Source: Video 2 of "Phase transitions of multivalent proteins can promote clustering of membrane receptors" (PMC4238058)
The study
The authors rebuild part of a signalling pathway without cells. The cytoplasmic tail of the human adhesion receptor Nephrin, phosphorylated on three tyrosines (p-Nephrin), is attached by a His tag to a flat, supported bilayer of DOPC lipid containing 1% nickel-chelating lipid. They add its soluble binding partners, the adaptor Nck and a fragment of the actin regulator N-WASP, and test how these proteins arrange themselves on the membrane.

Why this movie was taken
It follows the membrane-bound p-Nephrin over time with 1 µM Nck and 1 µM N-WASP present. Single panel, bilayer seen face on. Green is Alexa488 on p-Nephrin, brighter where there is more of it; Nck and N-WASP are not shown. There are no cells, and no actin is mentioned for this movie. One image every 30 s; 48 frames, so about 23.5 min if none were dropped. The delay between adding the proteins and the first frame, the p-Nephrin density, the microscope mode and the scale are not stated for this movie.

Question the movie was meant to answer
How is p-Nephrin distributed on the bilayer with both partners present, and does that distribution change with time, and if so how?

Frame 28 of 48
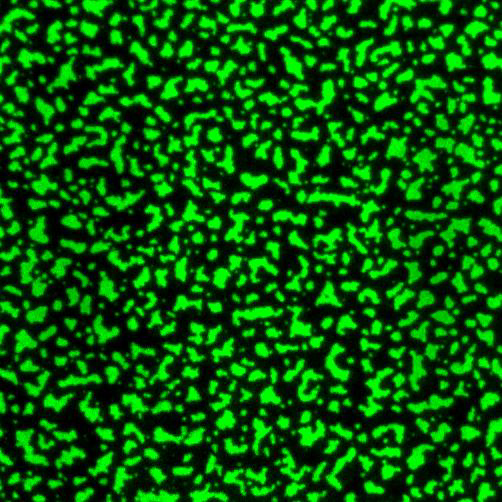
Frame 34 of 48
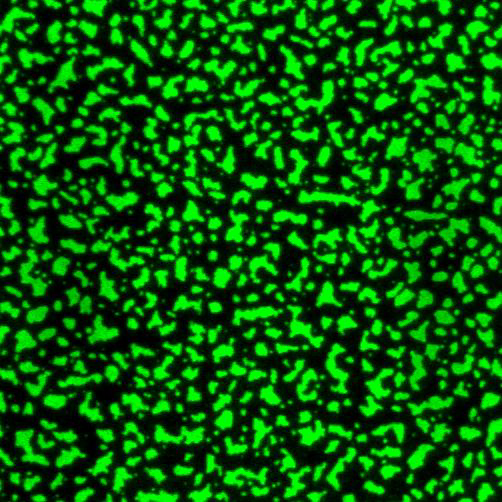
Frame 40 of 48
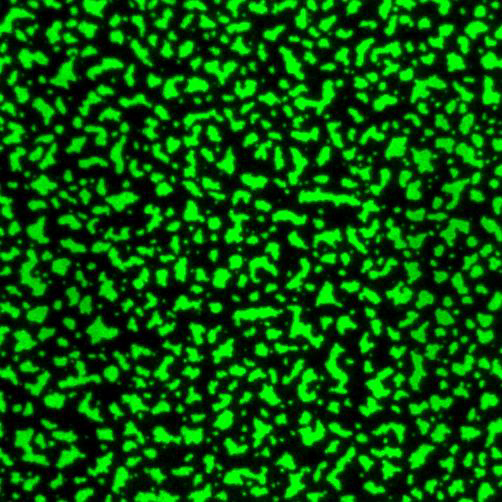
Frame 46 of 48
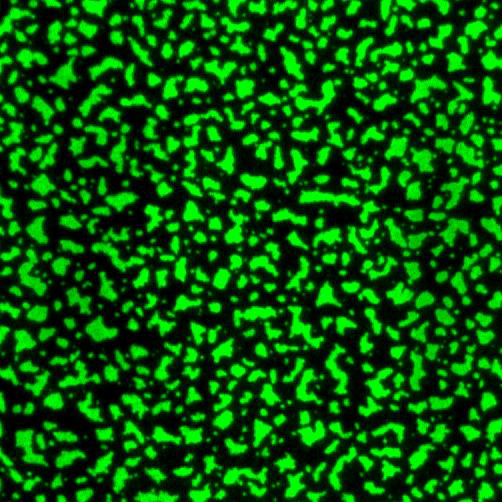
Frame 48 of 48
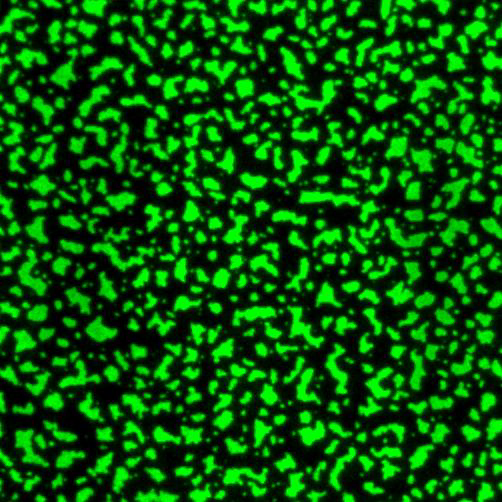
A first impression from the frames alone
Notches fill within minutes, but sharp outer corners of the same domain do not round up. Seen: a lambda-shaped p-Nephrin domain (frame 25) fills the space between its legs, passing through a stage with a tiny hole (frame 27), and is a nearly solid triangle by frames 28-29. It then keeps a pointed apex and angular corners to frame 48, about 10 min. The blocky patch also closes a small central hole (frames 5-9) yet stays angular. Established: line tension in a simple two-dimensional fluid should blunt sharp convex corners about as readily as it fills notches of similar size. Inference: notch filling may not be simple viscous flow. Facing arms with free SH2, SH3 and phosphotyrosine sites could zip together, or receptors from the pocket could be captured, while free outer corners are held by a yield stress, ageing or pinning. The notes treat notch filling as evidence of a viscous fluid, and this asymmetry weakens that reading.

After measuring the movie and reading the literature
Protein patches keep sharp corners while notches fill
In one recording of receptor patches on an artificial membrane, notches fill within minutes, as ordinary line tension predicts, but the field keeps about four-fifths of its sharp corners over 20 minutes, far more than line tension would leave; neither other movie opened retained corner sites to that degree.

When patches of a membrane-bound receptor merge, line tension should make them round. The first reader saw a patch fill the notch between its arms yet keep its points, and asked whether this speaks against a simple fluid.

The observation holds in both named domains. In the first, a bar meets its neighbour, a dark hole appears in frames 26-28, and the patch is a solid triangle by frame 29. Its area hardly changes (51 px gained, 47 lost), and two of its three tips stay within about 1 px to frame 48. Material is redistributed; the movie cannot show which bonds or molecules moved. The second patch closes its hole by frame 8 and stays blocky until it joins neighbours.

Across the field, notches move faster than corners of equal curvature, 0.88 against 0.53 px in 5 min. The reader expected equal rates, and that premise is wrong. In a fluid of fixed total area, boundary speed follows curvature minus its positive mean. Simulated line tension from the movie's own frame 9 gives ratios of 1.9-3.0 against 1.65. Zippering is not required. A residual asymmetry at the sharpest curvature remains above the models.

Corners are the unusual part, with limits. Early on, at 5% perimeter loss, pure line tension keeps more corner sites than the movie does (0.57 against 0.45), which speaks against simple pinning of every corner. From about 11% loss the order reverses, and at 20% the movie has 82% as many corners as at the start and still occupies 17% of the original sites, against 19% and none in the simulation; thermal noise does not close the gap. Corners are about as mobile as flat edges, where line tension would make them more mobile.

Some resistance to boundary motion is therefore likely, but its cause is untested. A uniform threshold and scattered pins each move the simulation towards the data, and neither fits fully. Direct tests for fixed pins disagree.

This is one movie of three. In Video 1, same added proteins, 26-54% of corners remain at the same perimeter loss, and patches of matched size reach circularity 0.92 against 0.71 here. Video 3, a weaker control, keeps few corner sites but not far fewer corners. Density, bilayer quality and glass cleaning could differ; the later protocol warns of defective bilayers.

The paper attributes irregular outlines to low line tension; its figures that I opened plot no corner behaviour. Pinning and kinetic arrest are known kinds of behaviour, so this is a modest new case. Dissolving and re-forming clusters on one bilayer would tell pins, which recur at the same sites, from a yield threshold.

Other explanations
(1) Plain line tension, constant area: accounts for the sign of the notch/corner asymmetry and for early corner loss; fails on corner number and sites at 11-20% perimeter loss. About 0.15 as full account.

(2) Uniform yield stress or ageing: simulated threshold gives stuck tips with moving notches. Against: freezes flat edges; the paper's bleaching shows near-full recovery, though exchange does not exclude a threshold. About 0.3.

(3) Fixed pins on glass or bilayer: for, tips at fixed positions; a first set of dots levels off (0.40, 0.71, 0.55 px2 at lags 1, 8, 16; 17 tracks at lag 16); vacated tip sites re-used 37/714 v 5/292 flat and 12/613 mildly convex. Against: 11 long-lived dots do not level off (2.12 px2 at lag 16); bright-return at tip sites is no higher (13/714 v 10/292); tip re-use may be re-extension of one arm; retreating tips leave dots at only 1-2% of sites. About 0.35.

(4) Zippering: not required; bonds not visible. About 0.05.

(5) Net receptor capture in the notch: disfavoured for the one domain measured (51 px gained, 47 lost); the movie cannot see exchange.

(6) Continual creation of new corners by merging and splitting: can keep tip number high, but not the 17-20% of original sites still occupied against 0 in simulation. Partial contributor, not separated.

(7) Artefact of blur, noise or display: blur and noise are in the simulations; optical limit is near. About 0.05.

(8) Lower density or tension: density unstated; coverage 32% here and 48% in Video 1. The perimeter-matched comparison reduces but does not remove this.

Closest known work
Nearest: PMC4238058 (opened): same movie, irregular shape, low line tension, fusion and fission. What is left as new: a corner/notch measurement and the perimeter-matched excess of corners over line tension.

PMC9361016 (opened): same nephrin system; warns of immobile or holed bilayers from poorly cleaned glass. Makes uneven support plausible; no corner pinning in the passages seen.

PMC9181613 (opened): EGFR tail with Grb2 coarsens into domains with 'undulating shapes'; no corner/notch comparison in the passages seen.

PMC11648614 (opened): N-WASP condensates on bilayers coarsen and fuse; no pinning in the passages seen.

PMC10611757 (abstract only): Tau arrests postsynaptic clusters on synthetic membranes; kinetic arrest is a known kind.

PMC7474073 (abstract only): geometric pinning of lipid domains by membrane shape; different cause and material.

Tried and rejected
My first draft said line tension alone fails at a comparable perimeter loss by setting 12% (simulation) against 8% (movie). That was not matched: at 7-8% the non-conserved model keeps as many tips (0.51 at 6.9%; movie 0.38 at 8.2%). I reran it matched: the claim survives only from about 11% loss and is narrowed to that.

The first comparison with Video 1 was matched in time only; now also in perimeter loss. It holds, more weakly from Video 1's frame 3 (0.54 of tips left).

Simulation starts carry fewer tips (300) than the movie (452) because smoothing removes fine corners, so fractions are compared.

One script returned nothing; simulations in a check were unstable and discarded, rerun; only the a check movie row is used.

I first expected flat-edge motion to exclude a yield threshold; the simulation showed it cannot be dismissed.

Time-reversed control: notches +0.96 px forward and -0.39 reversed over 5 min, so filling is irreversible.

Dots left by tips: 1-2% of sites v 0.2-0.5% by chance; dot tracks are few and two selections disagree.

